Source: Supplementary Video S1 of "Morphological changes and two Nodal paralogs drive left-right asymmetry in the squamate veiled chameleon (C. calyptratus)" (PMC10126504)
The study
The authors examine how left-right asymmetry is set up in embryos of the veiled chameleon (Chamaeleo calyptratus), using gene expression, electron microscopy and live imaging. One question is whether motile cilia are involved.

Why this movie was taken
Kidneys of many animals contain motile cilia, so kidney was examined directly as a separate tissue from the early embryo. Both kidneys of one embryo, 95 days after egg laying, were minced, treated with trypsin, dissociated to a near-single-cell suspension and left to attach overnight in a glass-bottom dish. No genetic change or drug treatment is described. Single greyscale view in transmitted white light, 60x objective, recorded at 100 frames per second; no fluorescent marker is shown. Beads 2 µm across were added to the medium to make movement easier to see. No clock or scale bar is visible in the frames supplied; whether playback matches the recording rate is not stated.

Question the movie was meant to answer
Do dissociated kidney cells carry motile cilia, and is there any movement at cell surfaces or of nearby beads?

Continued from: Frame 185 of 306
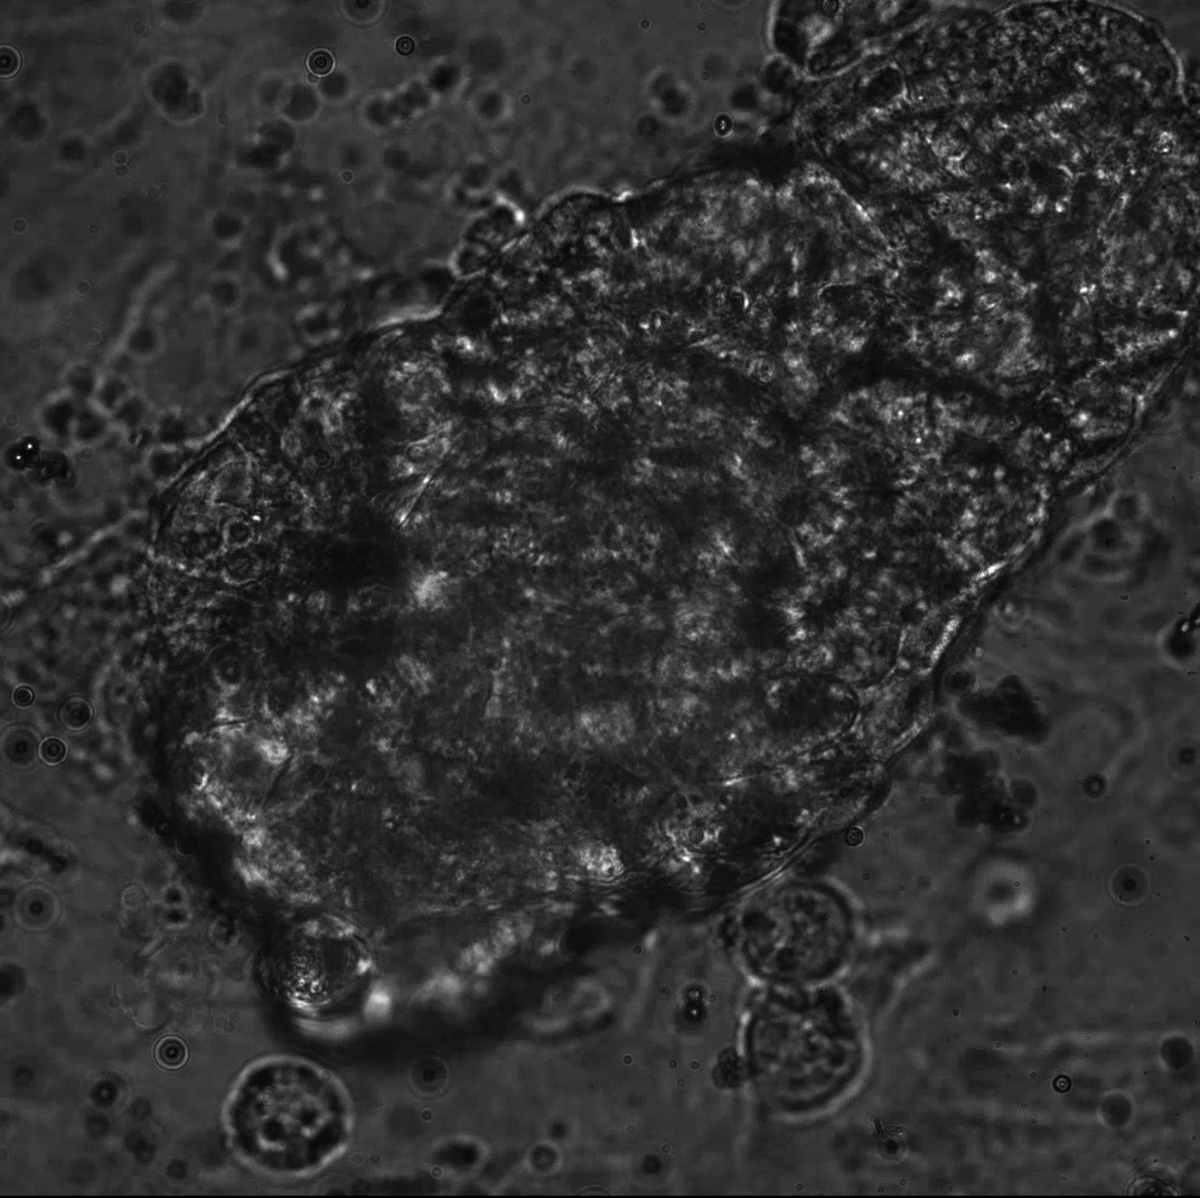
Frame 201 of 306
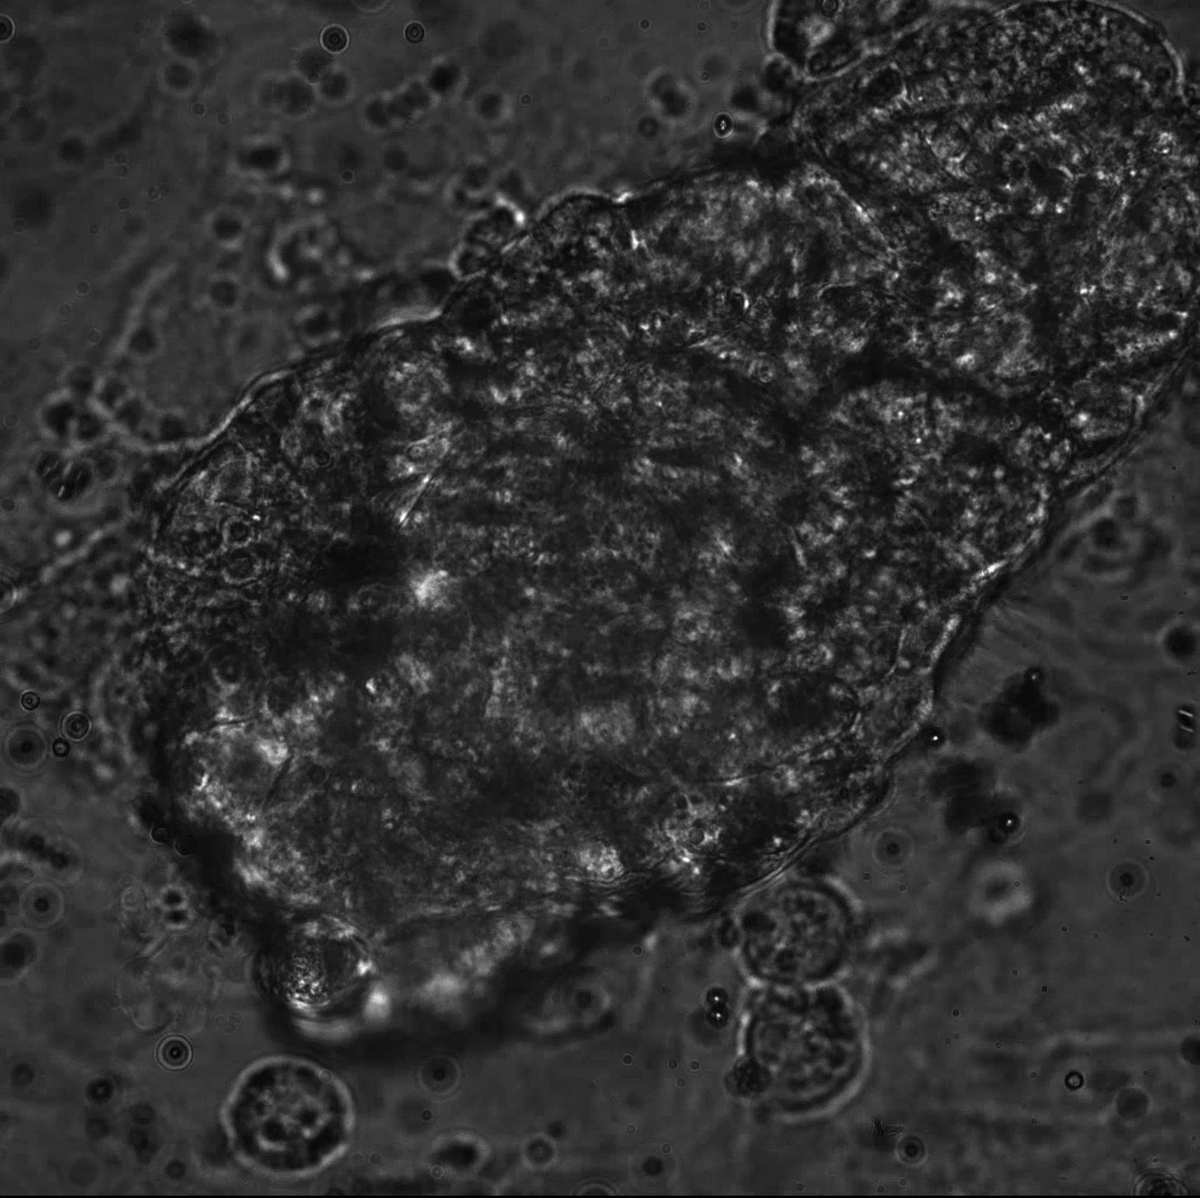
The cilia are pulling some beads in and releasing others, so the flow beside this tissue recirculates rather than running one way. Beyond the tethered clumps, a short bead chain travels toward the tissue, turns and heads outward again, covering at least four bead diameters in eight exposures, if it is the same chain. Distant beads mostly drift a diameter or less in that time. The curved path brings back my eddy idea for the free beads, while the clumps still look held in place.

The tuft starts folded and then appears splayed several times, without giving a beat rate. A bead comes into focus on the flank beside the clumps and creeps along the border toward the shafts. Another, resting on the border near the paired cells, lifts off and blurs.

Off the opposite flank, the clump swings about one and a half diameters back toward the tissue. This fits a tethered load being pushed and recoiling, but no cilia show clearly there in these frames. The rounded cells stay still.

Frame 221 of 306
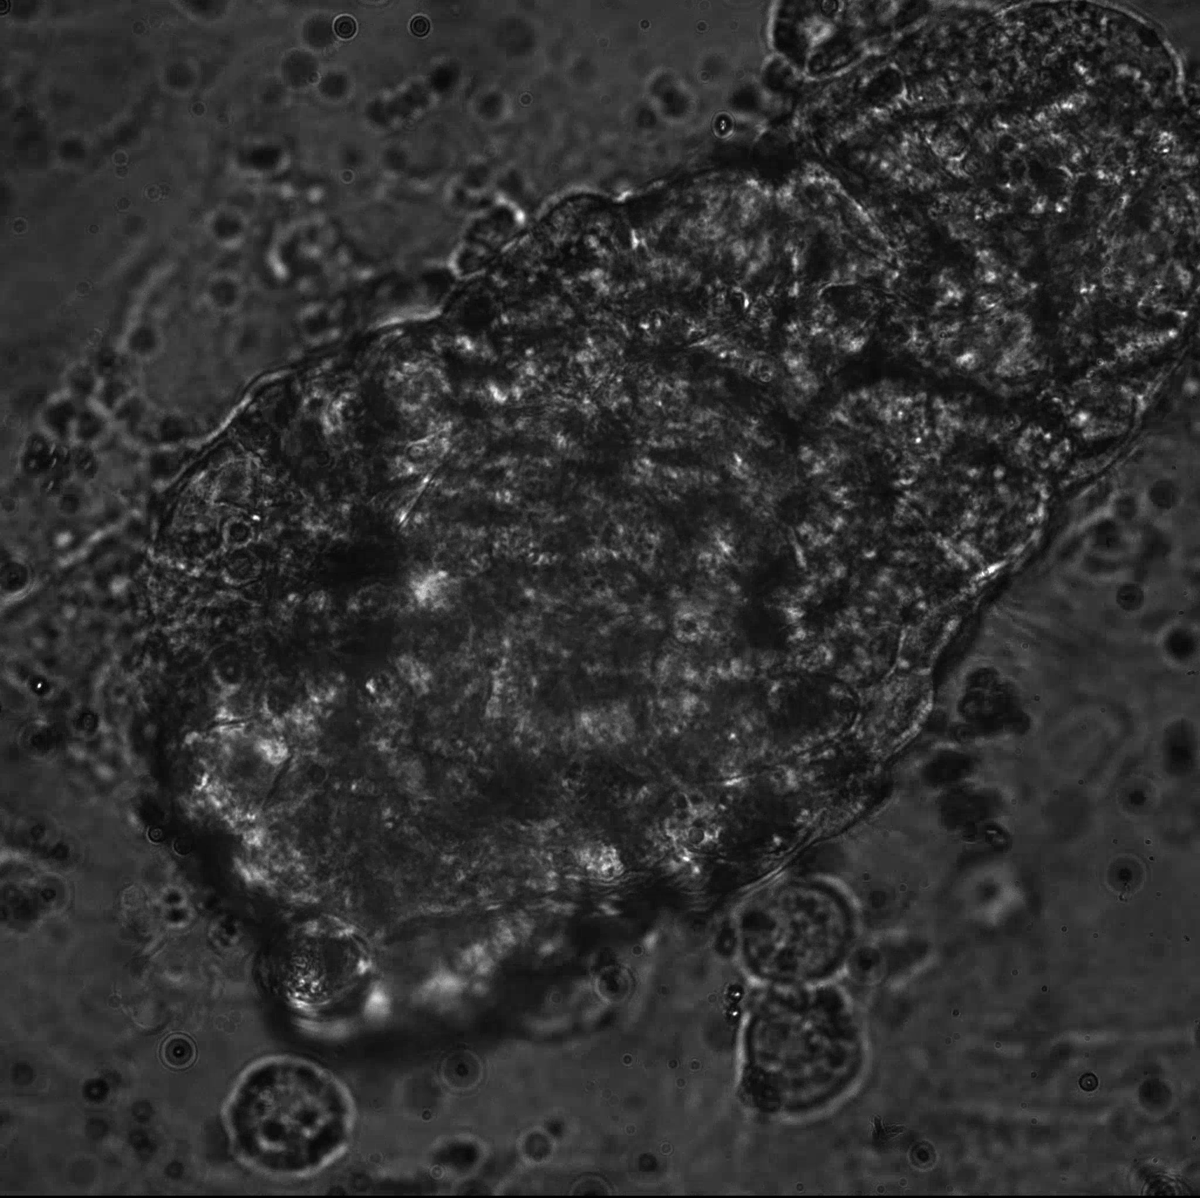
The cilia keep driving uneven, local flow. A bead between the lower clump and the paired cells, if it is the same one throughout, jumps about two diameters toward those cells in two exposures. It then hovers or slips back slightly for three, before stepping on in roughly the same direction. A bead beside the paired cells meanwhile glides slowly and evenly, so uneven timing of the images cannot easily explain the steps.

The upper clump is drawn about two diameters toward the flank by mid-interval, elongates, then rolls until its separate beads sharpen. It still does not escape, as expected of a loosely tethered load. The bead resting on the border creeps outward about a diameter and is lost from view as the clump moves in, another weak attachment.

The tuft remains rooted and repeatedly splays, without giving a frequency. Off the opposite flank, the clump swings outward about two diameters and then back, still captive. The rounded cells stay still; a bead pair drifting against one is probably just carried there.

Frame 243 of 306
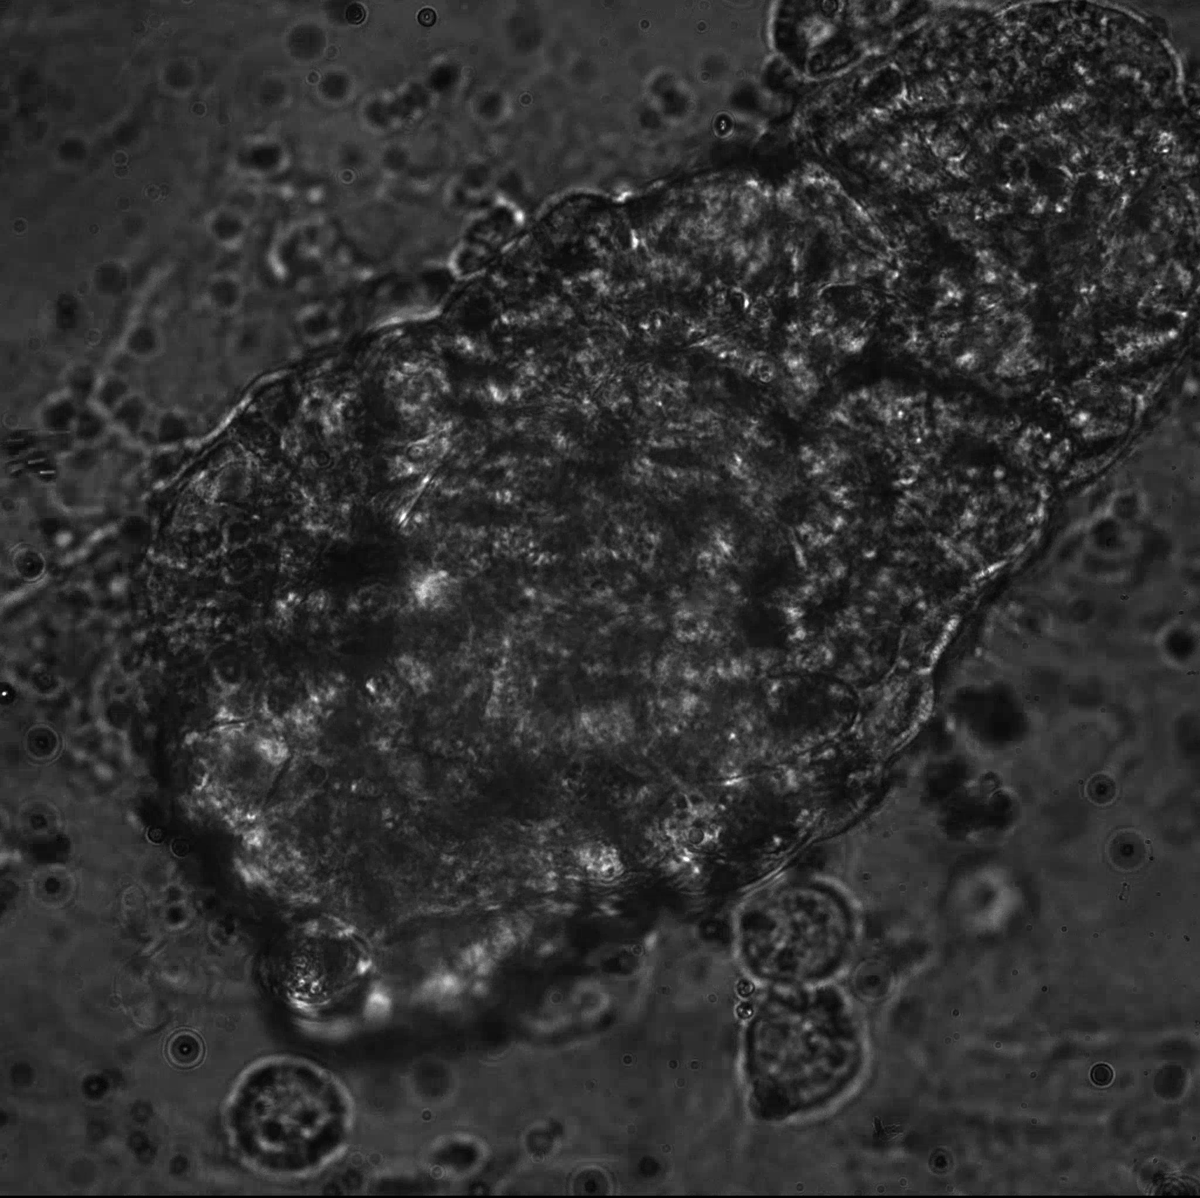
The cilia draw beads toward the tuft along a shared curved path, which makes a local circulation they maintain the simplest reading. One bead, then apparently a second, comes in from the medium, slows near the shaft tips and turns back along the flank past the upper clump. The second covers about five or six bead diameters in four exposures (a few hundred µm/s if these were consecutive and it is one bead), while one beyond the lower clump shifts only about a diameter in eleven. The shafts splay repeatedly and end as a short blur at the border, and the clumps rock and roll but stay captive.

Off the opposite flank, thin bright lines stand against the border in three successive exposures, changing tilt and spreading into a small fan. This is the clearest view of cilia on that side. The clump facing them sharpens and then smears into parallel streaks nearly a diameter long while the tissue stays crisp, so it moved fast within one exposure. Both signs make a second beating patch very probable. The rounded cells stay still; the bead pair now against one shares the slow drift.

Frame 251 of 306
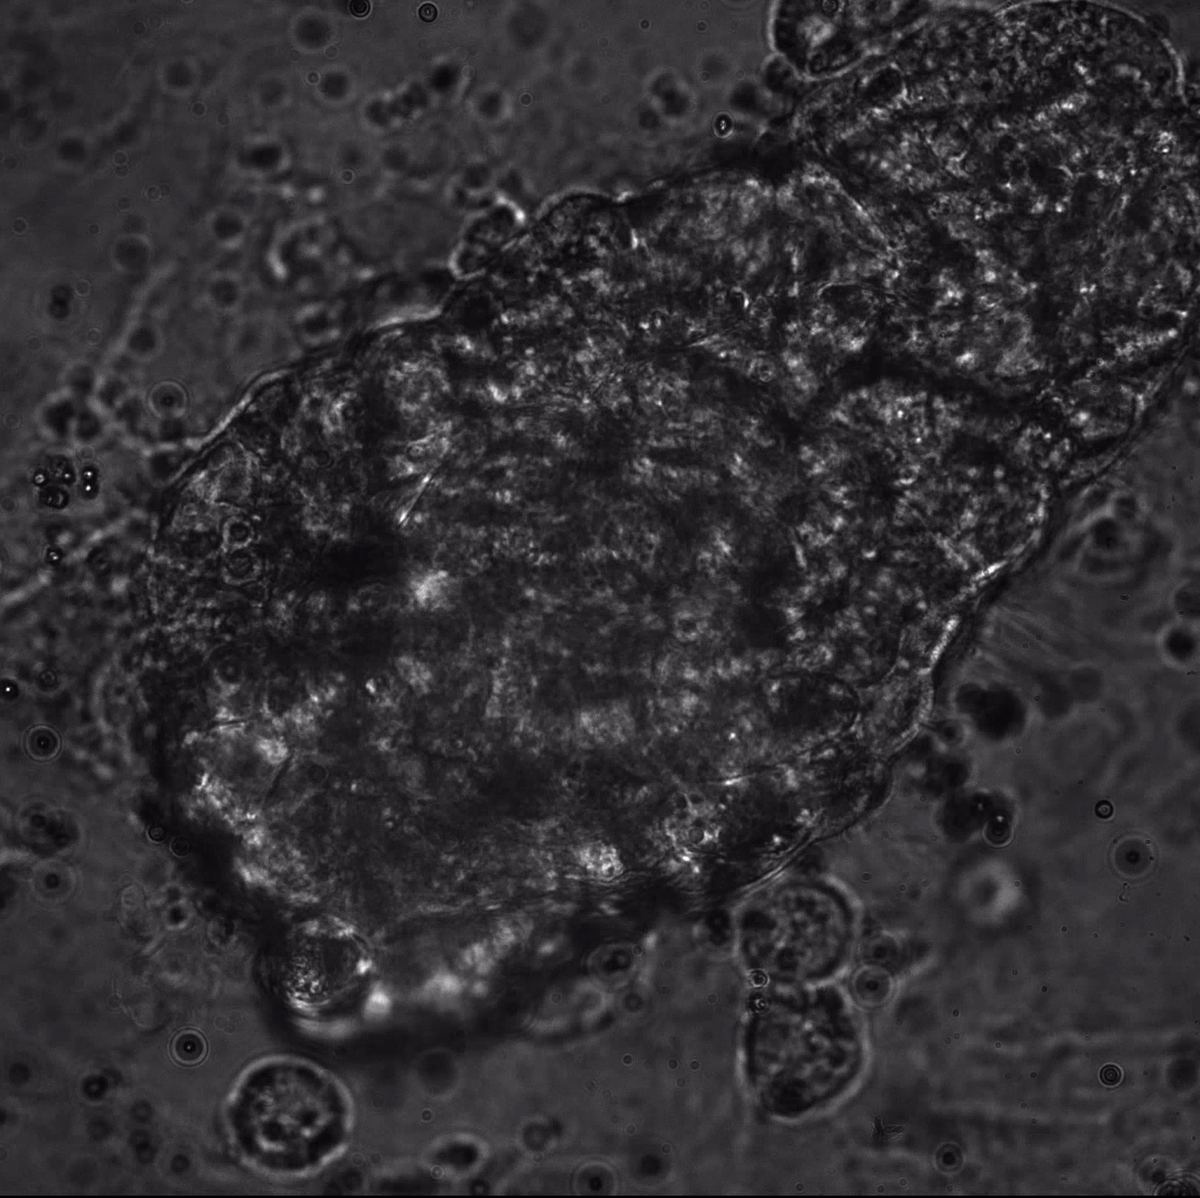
The clump off the flank opposite the tuft is jerked, not carried steadily. Its streaks resolve into separate beads as it moves about one and a half diameters toward the tissue within three exposures, then it mainly rolls and spreads. This confirms that the streaks were motion smear, and the stroke-then-recoil pattern fits a load tethered to, or struck by, cilia on that side. Another bead sharpens beside that border and a third creeps about a diameter toward the tissue, while distant beads drift half a diameter or less.

The tuft, folded at the start, is splayed again by the end, so its cilia have moved through at least part of a beat. The lower clump rolls until a bead pair sharpens, still captive. The rounded cells stay still.

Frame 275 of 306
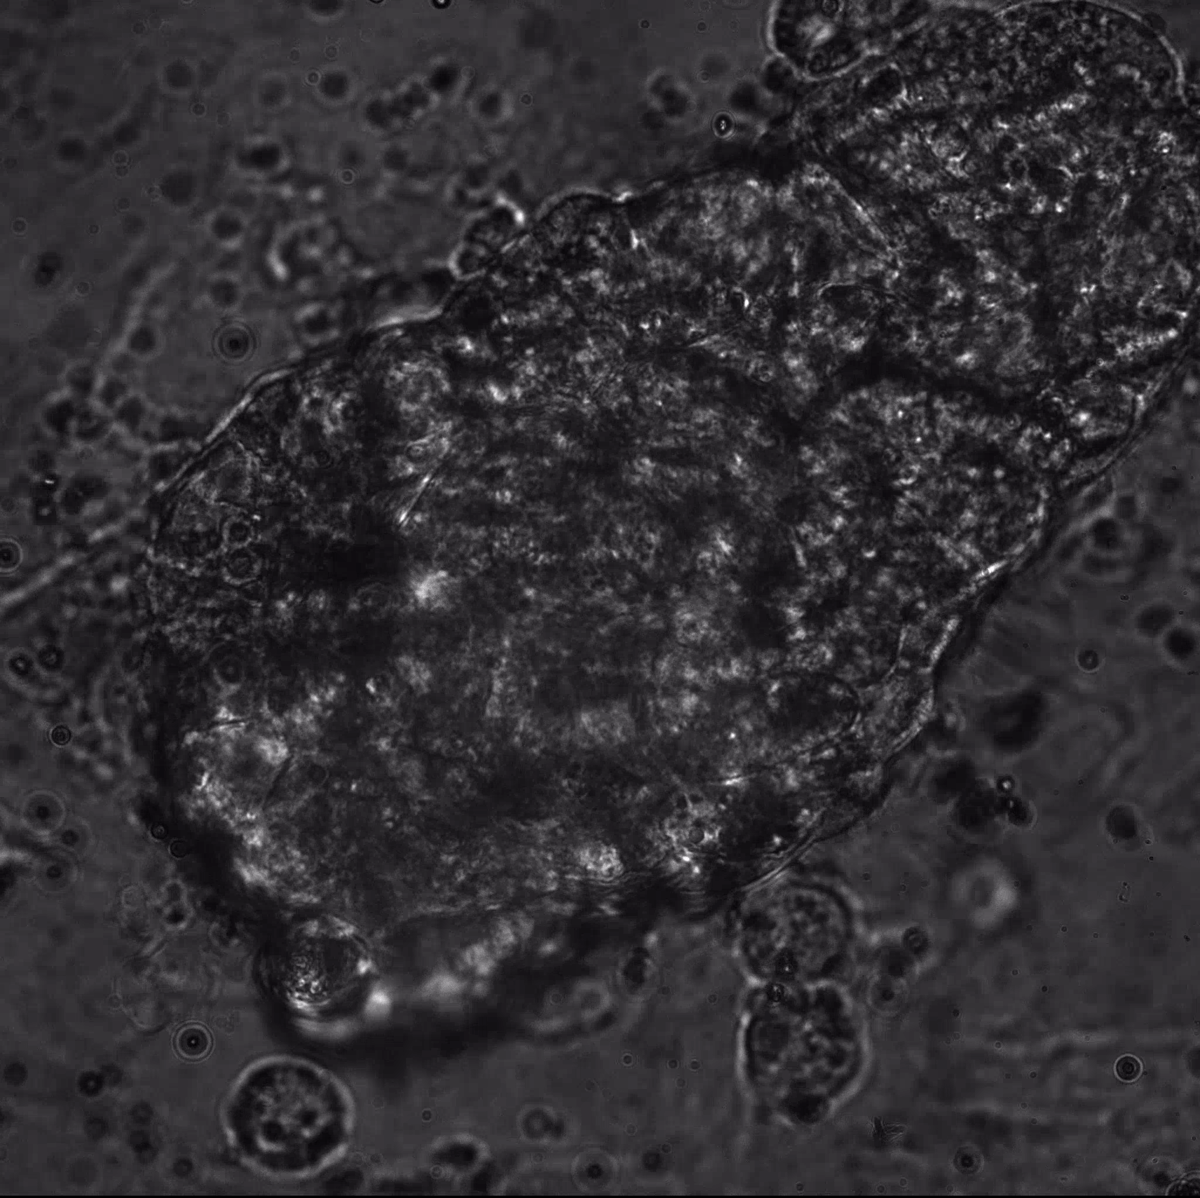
The cilia go on beating and feeding beads through the same local circulation. The tuft alternates between splayed, arched and shortened postures with no smooth progression from one exposure to the next, so it completes beats without revealing their frequency.

Near the end, a bead enters focus beyond the shaft tips and travels about three diameters in two exposures (a few hundred µm/s if these were consecutive and it is the same bead). Free beads far from the cilia shift by about a diameter or less in all twelve exposures. Two beads beyond the lower clump converge until they overlap in a blurred body, so the flow there is uneven and partly in depth. Another surfaces at the border, creeps toward the upper clump and is lost.

Both clumps remain captive. Off the opposite flank, the clump blurs, swings, sharpens near its starting place, then blurs again, consistent with intermittent forcing of a tethered load by cilia there. The rounded cells stay still; beads over them only creep.

